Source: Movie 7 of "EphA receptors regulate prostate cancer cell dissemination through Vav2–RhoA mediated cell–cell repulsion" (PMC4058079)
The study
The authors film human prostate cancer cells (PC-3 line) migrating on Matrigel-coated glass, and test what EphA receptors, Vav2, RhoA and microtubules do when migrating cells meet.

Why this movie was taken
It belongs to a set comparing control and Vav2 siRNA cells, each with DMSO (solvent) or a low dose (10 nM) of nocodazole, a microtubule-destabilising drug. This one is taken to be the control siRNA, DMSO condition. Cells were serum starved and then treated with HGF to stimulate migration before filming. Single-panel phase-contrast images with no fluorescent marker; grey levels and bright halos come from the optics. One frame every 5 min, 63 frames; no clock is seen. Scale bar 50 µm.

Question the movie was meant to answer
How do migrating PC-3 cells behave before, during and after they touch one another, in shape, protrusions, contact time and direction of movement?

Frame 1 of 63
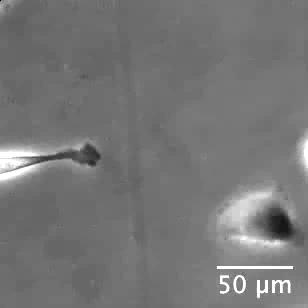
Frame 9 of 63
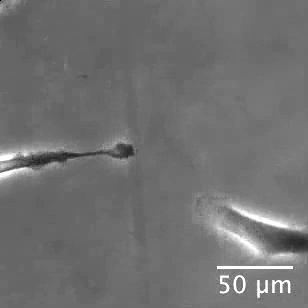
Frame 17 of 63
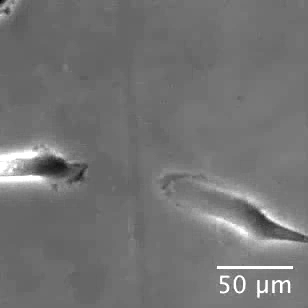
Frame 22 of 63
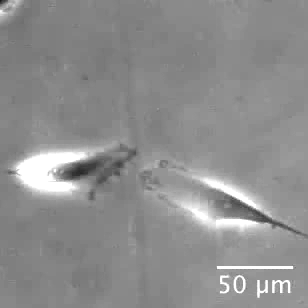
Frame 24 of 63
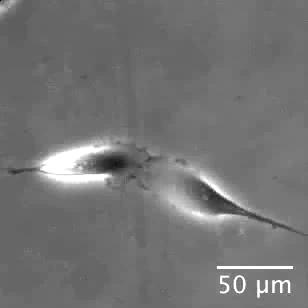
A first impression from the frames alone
Ruffling swellings seem to travel repeatedly from the base of the process to its tip, and the 'collapse' may be replacement of one front by the next. Seen: a ragged swelling lies at the shaft base in frame 9, about halfway out with a thin old tip ahead in frame 11, and the pad is enlarged at the tip in frame 13, when another swelling is already at the base. Frame 15 repeats the frame 11 pattern: a large ruffling mass behind a thin distal stalk. If these are the same structures moving, my estimate is about 2.5-3.5 um/min with a repeat of about 20 min. Known: neurons send growth-cone-like actin waves outward along neurites at a few um/min. Inference: this carcinoma cell may use a similar wave, and the 35 um retraction by frame 17 may be loss of the outpaced old tip while the new wave becomes the fan of frame 18. The notes treated the swellings as static thickening and the retraction as simple turnover.

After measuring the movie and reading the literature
Ruffling swellings travel along a cancer cell's arm
In one filmed prostate cancer cell, two ragged swellings in turn (and perhaps a third before them) formed near the base of its long thin front arm and moved outward at 2-3 micrometres a minute, much as actin waves do in young neurons; one was followed all the way to the tip.

The first cell has a long narrow arm ending in a ruffled pad. Frame by frame, a ragged swelling gathers at the base in frames 8-9, is midway in frames 10-11 with a thin shaft and small old tip ahead, and joins the tip in frames 12-13. A second is at the base by frame 13 and midway by frame 15.

A kymograph puts the first at 27, 41, 49, 58, 70 and 83 um, 2.2 um/min, and the second at 22, 31, 45 and 61 um, 2.65 um/min, about 22 min behind. A third, earlier one rests on two points and its profile shift does not support it well. A fixed scratch moves one pixel or less, and the tail of the second cell carries no moving bulge. So outward motion is confirmed for two events in one cell; one was followed to the tip.

Actin and its regulators could not be tested here. The best explanation, an actin wave like those in neurons, is inference. Hippocampal waves move at 2-3 um/min, 2-3 times an hour, flare the membrane and enlarge the growth cone on merging, which fits. Three measurements do not help it: the pad was shrinking before the wave started, the tip fell back only about 6 um during it with no net gain (neurons: 15-20 um), and total dark area rose, as inflow of material would give. Forward flow of cytoplasm remains the main rival, though the first swelling leaves a thin shaft behind it.

The claim about the collapse is not shown. Between frames 15 and 17 the tip falls from about 87 to 57 um, past where the second swelling had been, while the cell body moves in. A fan then advances to 96 um by frame 20. Replacement by the new wave and contraction of the whole arm both fit.

The label needs correcting: Fig 4A's Vav2 siRNA row shows these cells, and file numbers run one ahead of movie numbers. The published stills start at about frame 22, after the waves, and keyword reading of the text found no mention of them.

None of five other movies gave a clear repeat, but few contain such an arm. Similar waves are known outside neurons, in 3T3 cells on nanofibres (cited) and in cells on suspended fibres. This is a new case of a known kind, in one cell. LifeAct imaging every 10-20 s in control and Vav2-depleted cells would test actin and show whether it is common.

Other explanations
1. Cytoplasm or cell body sliding forward, 0.2 for the swellings. For: total dark area rises f7-12, shaft thickens and cell body follows in wave C. Against: wave B is discrete, ragged, widens as it goes and leaves a thin shaft behind.
2. Swellings appearing and fading in place, 0.04. For: plateau-like peaks in f8-9, weak wave A. Against: f10-13 and f13-15 ordered motion, best correlation at a non-zero shift.
3. Drift or compression artefact, about 0.01. Scratch is within 1 px; compression blocks blur outlines in f10, f13 and f14 but cannot give the motion.
4. For the retraction alone: contraction of the whole process with cell-body advance, about 0.5. Seen in f16-17, equally compatible.
5. For the retraction alone: response to the approaching second cell without visible contact, about 0.15. Cannot be tested here.

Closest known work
Nearest opened: PMC5741660, hippocampal neurons. Same: speed, frequency, flaring, bigger tip on merging. Different: neurons, actin label, many waves, and a 15-20 um pull-back of the tip for which only about 6 um is seen here in wave B.
PMC5372798 (opened): neuronal waves on stripes; also states that fin-like waves occur in 3T3 cells on nanofibres, citing Guetta-Terrier 2015 (not opened; not found by search).
PMC7374753 (opened): ruffles like cyclic actin waves run along elongated cells on suspended fibres at 6.58 um/min; HeLa among the cell types forming the resulting twines.
PMC13400641 (opened): moving F-actin assemblies in U251 glioma and COS7 that push the edge; not swellings on a shaft.
PMC4805541 and PMC13538037: search openings only.
Left as new: one PC-3 cell on flat Matrigel doing this without a fibre or stripe.

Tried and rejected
Drift and static thickening rejected by measurement. The phase-correlation drift estimate of a check was discarded: on a featureless crop it gave jumps up to 18 px; the scratch profile was used instead (f18 gives an unreliable -4 px because of a ring of debris). Pad shrinkage as a specific effect of the wave rejected: it began earlier. Wave A as a firm third event rejected. The s5 thickening not counted as a repeat. A 35 um retraction not reproduced (about 30 um). Searches found no PC-3 case, but only openly licensed titles and abstracts are searched. One script failed and was rerun.

